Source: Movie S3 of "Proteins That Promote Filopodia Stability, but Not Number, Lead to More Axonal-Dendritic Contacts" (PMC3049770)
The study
The authors use cultured hippocampal neurons from embryonic rats. They express different proteins in them, film dendritic filopodia (thin, headless protrusions from dendrites), and ask how filopodia number and motility relate to contacts with axons and to synapse formation.

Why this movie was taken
It is part of the basic description of control neurons expressing GFP, without a test protein. Two sets of neurons were labelled separately: green is GFP filling one neuron, whose dendrite and filopodia are followed; red (appearing orange) is DsRed filling an axon of another neuron. Both are cell fills, not synapse markers. Single panel, green and red merged, live widefield fluorescence at 37°C, 63× objective, single focal plane. A white arrowhead was added by the authors. One image per min; the printed clock runs from 0 to 50 min. Culture age and scale are not stated for this movie.

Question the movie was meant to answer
How do the dendritic filopodia behave relative to the neighbouring axon over this period, and are any contacts between them made, kept or lost?

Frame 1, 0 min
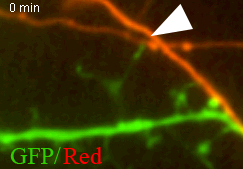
A young hippocampal dendrite is sampling its surroundings with filopodia, actin-based protrusions that extend, sway and retract over minutes. In other work, their motility depends on actin polymerising near the tip against retrograde flow and myosin-driven contraction. A filopodium that meets an axon can adhere and stabilise, and some then recruit synaptic proteins and become spines, while many others withdraw. This movie asks which fate follows in a control neuron. GFP and DsRed only fill the two cells, so they report shape and proximity, not synapses.

At the start, the dendrite already carries protrusions of several forms. The longest filopodium branches at a flattened, triangular node that probably holds a branched actin network. One branch reaches to the marked site, its tip ending beside a swelling where DsRed-filled axonal processes cross, while the other curls into axon-free space. Nearer the axon, a thicker protrusion sends a fine process to the axon's edge. A short, round-headed, spine-like protrusion lies against the axon, with the two fills overlapping where they meet. The long branch is therefore at, or within a very short distance of, the axon; a single widefield plane cannot separate touching from passing above or below. Whether it holds on must be judged from its persistence.

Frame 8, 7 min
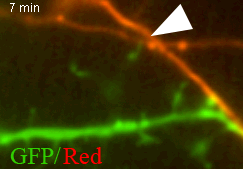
The dendrite is keeping some of its axonal encounters while letting another go. The thicker protrusion's fine process, which reached the axon's edge at the start, bends away over the first few minutes, leaving a clear gap by 4 min. That gap probably reflects local actin disassembly and retraction after a touch too weakly adhesive to hold, although it may only have been a near miss. The protrusion's broad side lobe also fades, but here the dendrite and spine blur too, so the lobe may only be leaving focus.

By contrast, the long filopodium's tip stays beside the marked axonal crossing throughout, so adhesion there is plausible but unproven. Its branch becomes more beaded, with GFP-filled cytoplasm gathered into a rounded swelling behind the tip, while its curled sister branch shifts slightly but meets no axon. The node and connecting shafts dim, most likely by leaving the focal plane; this need not mean that the branch has detached. The short spine-like protrusion keeps its apposition to the axon, the steadiest of the three.

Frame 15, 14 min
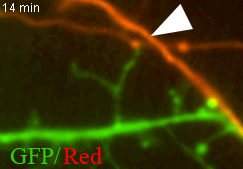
The dendrite keeps its long filopodium at the marked axonal site. From 7 to 12 min its tip stays beside the DsRed-filled crossing (the 13-min image only repeats that of 8 min), and at 14 min an unbroken Y of GFP-filled cytoplasm runs from dendrite to axon and to the curled sister branch. The Y sharpens just as part of the thick axon blurs, so the focal plane has moved and nothing has regrown; the broad triangular node was at least partly blur.

The small axonal swelling shifts back and forth along its thin branch, then sits farther from the thick axon at 14 min. Its neighbour across the crossing is steady except at 11 min, when it lies well outward for a single image, then is back. Both are probably mobile packets of cargo or shifting varicosities. The tip still lies next to the first, compatible with adhesion but not proof of a synapse.

The spine-like protrusion now resolves as a round head against the axon. The middle filopodium shows a bead where its side lobe was, while its axon-directed process nearly vanishes; both changes are probably focal.

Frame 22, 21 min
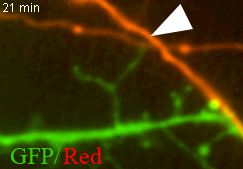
The long filopodium stays at the axonal crossing even though the DsRed-filled swelling beside its tip leaves. The swelling travels along the thin axon away from the crossing, quickly until 17 min, then pauses until 20 min before jumping on by 21 min (the 15-min image repeats that of 14 min). This stop-and-go motion suggests transported cargo bulging the axon rather than a fixed bouton. Because the tip does not follow, any adhesion is more likely to the axon shaft, although overlap still cannot prove touch.

The filopodium remains flexible behind its tip. Its node shifts away from the axon, and a GFP-filled thickening slides toward the node until 18 min, then back outward, perhaps as cytoplasm moves with local actin or membrane remodelling.

The middle filopodium's axon-directed process shows again from 16 min as a faint thread ending in a small bead. The bead lies close to the blurred axon edge until about 18 min and stops short of it at 21 min. A small new protrusion rises from the nearby dendritic shaft, so sampling continues. The spine-like head keeps its apposition.

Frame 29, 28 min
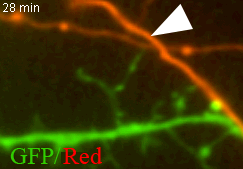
The dendrite holds its long filopodium at the axonal crossing while a shorter one tries the axon again. Beside the crossing the tip hardly moves, but GFP-filled cytoplasm is still redistributing behind it: the existing thickening edges toward the tip until 24 min and slips back, and another bulge forms next to the node by 27 min. Persistent placement with a mobile shaft fits an anchored tip, though anchoring remains unproven.

The middle filopodium's side process closes most of its gap by 24 min, then thins and lies at or very near the axon's edge from 26 min. Its earlier withdrawal was therefore not final, although touch cannot be confirmed. A neighbouring shaft protrusion extends, folds low and extends again, probably through repeated actin assembly and collapse.

In the thin axon, the departed swelling creeps back toward the crossing, then jumps away between 26 and 27 min, further favouring transported cargo; another swelling appears farther along. The spine-like head keeps its apposition.

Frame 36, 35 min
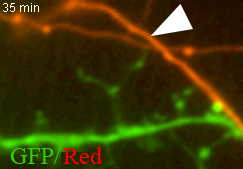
The dendrite keeps its long filopodium at the axonal crossing even as the axon changes shape beside it. From 30 to 33 min a blurred DsRed-filled bulge flares from the thick axon next to the tip, largest at 31 min, then is gone by 34 min. It may be a brief axonal protrusion or a packet passing out of focus; the tip neither follows nor withdraws. Behind the tip the GFP-filled thickening creeps outward, mostly from 32 min, until cytoplasm is gathered near the tip and at the node, and the shaft between is slender. A held tip on a shifting shaft is compatible with adhesion, though it does not indicate a maturing spine.

The middle filopodium's side process draws back slightly from the axon's edge and ends in a small bead, so its approach did not last. The neighbouring shaft protrusion stands up until 30 min, then folds low, while one farther along the dendrite grows a knobbed end. Such turnover probably reflects local actin assembly and collapse.

In the thin axon, the departed swelling runs away until 32 min, nears another without merging, then backs up and pauses, suggesting bidirectional transport. The spine-like head keeps its apposition.

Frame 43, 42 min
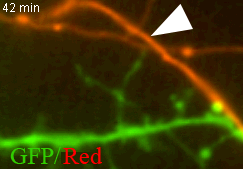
The long filopodium is being reshaped from its base while its tip stays at the axonal crossing. Its node slides back toward the dendrite, most clearly from 38 min, so the stalk shortens by about a fifth and the axon-facing branch lengthens. The GFP-filled thickening behind the tip spreads into a slender streak, and a faint spur appears at the node from 40 min. Tension in the stalk, or the two branches unzipping, could probably move the node this way. The sister branch also straightens without being pulled in, though it meets no axon. A held tip therefore cannot by itself identify axonal adhesion, because attachment to the substrate may contribute.

The middle filopodium's side process fades without regaining the axon, by retraction or defocus. The knobbed protrusion farther along the dendrite also shrinks or fades, while the neighbouring shaft protrusion rises again by 42 min.

In the thin axon, the travelling swelling heads back toward the crossing from 38 min. Its neighbour advances, then slips back, so the two move independently, as transported cargo would. Near them a blurred DsRed-filled process swings into view at about 35–39 min and is gone again. The spine-like head keeps its apposition.

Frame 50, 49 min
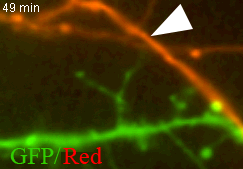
The long filopodium's axon-facing branch is emptying of cytoplasm. From 44 min the GFP-filled thickening slides back toward the node, leaving only a faint thread near the axon by 49 min, while the sister branch stays bright. The distal shaft is probably thinning, perhaps early in retraction, though it could be rising out of focus; neither clear release nor secure contact is visible. The node's spur lengthens until 46 min, then shrinks to a stub by 48 min, and the sister branch's bent end collapses into a small knob without any axon nearby.

The middle filopodium stays short of the axon, and the small shaft protrusions subside by 49 min. The spine-like head keeps its apposition, the steadiest association in the movie.

In the thin axon, both swellings shift away from the crossing at 44 min and back by 46 min, so movement of the axon itself may contribute to shifts that otherwise look like independent transport. The blurred DsRed-filled process splays out a second time, from about 44 to 47 min, and is largely gone by 48. The swelling across the crossing, steady for most of the movie, jumps outward at 47 min and then shifts back and forth.

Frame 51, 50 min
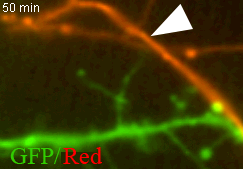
The long filopodium has not visibly let go by the last frame. Its GFP-filled thickening slips slightly farther toward the node, but the thread beyond it is a little clearer and still runs to the thin axon near the crossing. Cytoplasm has drained back from the distal shaft, but loss of contact is not shown. The sister branch's knob rounds up, still with no axon near it.

In the thin axon, one swelling appears to jump toward its nearly stationary neighbour, to about where one lay at 47 min. This favours local transport over movement of the whole axon, although one-minute gaps leave its identity uncertain. The swelling across the crossing also shifts back toward it.

Over 50 min, the dendrite keeps two appositions, at the long filopodium's tip and the spine-like head, while the middle filopodium approaches and withdraws repeatedly. Adhesion could explain the persistence, but the sister branch persists just as long with no visible axon, and cell fills in one focal plane cannot establish touch or a synapse.

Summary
The dendrite samples its surroundings with filopodia whose actin cores probably assemble, bend and collapse, while adhesion may hold some tips in place. The long, forked filopodium begins with one branch beside the marked axonal crossing and keeps its tip at or near it. GFP-filled cytoplasm shifts along this branch, and from about 38 min its node slides toward the dendrite, shortening the stalk by about a quarter and lengthening the axon-facing branch. After 44 min cytoplasm drains from the distal shaft, leaving a faint thread at 50 min.

The middle filopodium behaves differently. Its fine process leaves the axon's edge by 4 min, is close again at 16–18 min and at or very near it at about 25–28 min, then withdraws or fades. A change of focal plane at 14 min alters its apparent form. Small shaft protrusions rise and subside nearby. The round, spine-like head stays against the axon from 0 to 50 min; dendrite and axon drift together in the image. Meanwhile, DsRed-filled swellings travel and reverse along the thin axon, probably as transported cargo. The dendrite thus combines persistent appositions with brief approaches.

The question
The movie answers partly. The filopodia behave unequally: the marked tip remains at or near the axon (0, 14, 28 and 42 min), with a fainter, less certain end at 50 min; the spine-like head stays apposed throughout; and the middle filopodium approaches and withdraws (0, 4, 25–28, 35 min). Two images are repeats (13 min of 8 min, 15 min of 14 min), so they add no evidence.

Actual contacts made, kept or lost remain unproven, because cell fills in one focal plane cannot separate touch from overlap. Both lasting appositions already exist at 0 min, so their formation is not seen. The sister branch also lasts 50 min without a visible axon, so persistence alone does not show axonal adhesion. Synapse formation cannot be judged.

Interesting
The filopodial node moves toward the dendrite while the axon-side tip stays nearly in place. The branches may be unzipping, or stalk tension may pull the junction. The movement is clear; the mechanism is a guess. Imaging actin and membrane while inhibiting myosin II, or cutting one branch by laser, would test it.

The swelling beside the tip leaves between 14 and 21 min, but the tip stays. If attached, the filopodium may hold the axon shaft rather than a bouton. I am moderately sure the two separate, but not of attachment. Labelled vesicles, mitochondria and presynaptic proteins, with super-resolution imaging, would distinguish cargo, bouton and contact site.

From 30 to 33 min a blurred DsRed-filled bulge flares from the thick axon beside the tip, then vanishes, and the tip does not respond visibly. The flare is clear; whether it is an axonal protrusion or passing cargo is not. Z-stacks with a membrane label would tell. Elsewhere, the thick axon appears to join the thin one from about 34–38 min, but its blurred limb was there earlier and image drift and focus bring it into view. Zippering, known from olfactory axons (PMC5478281), is therefore not shown.

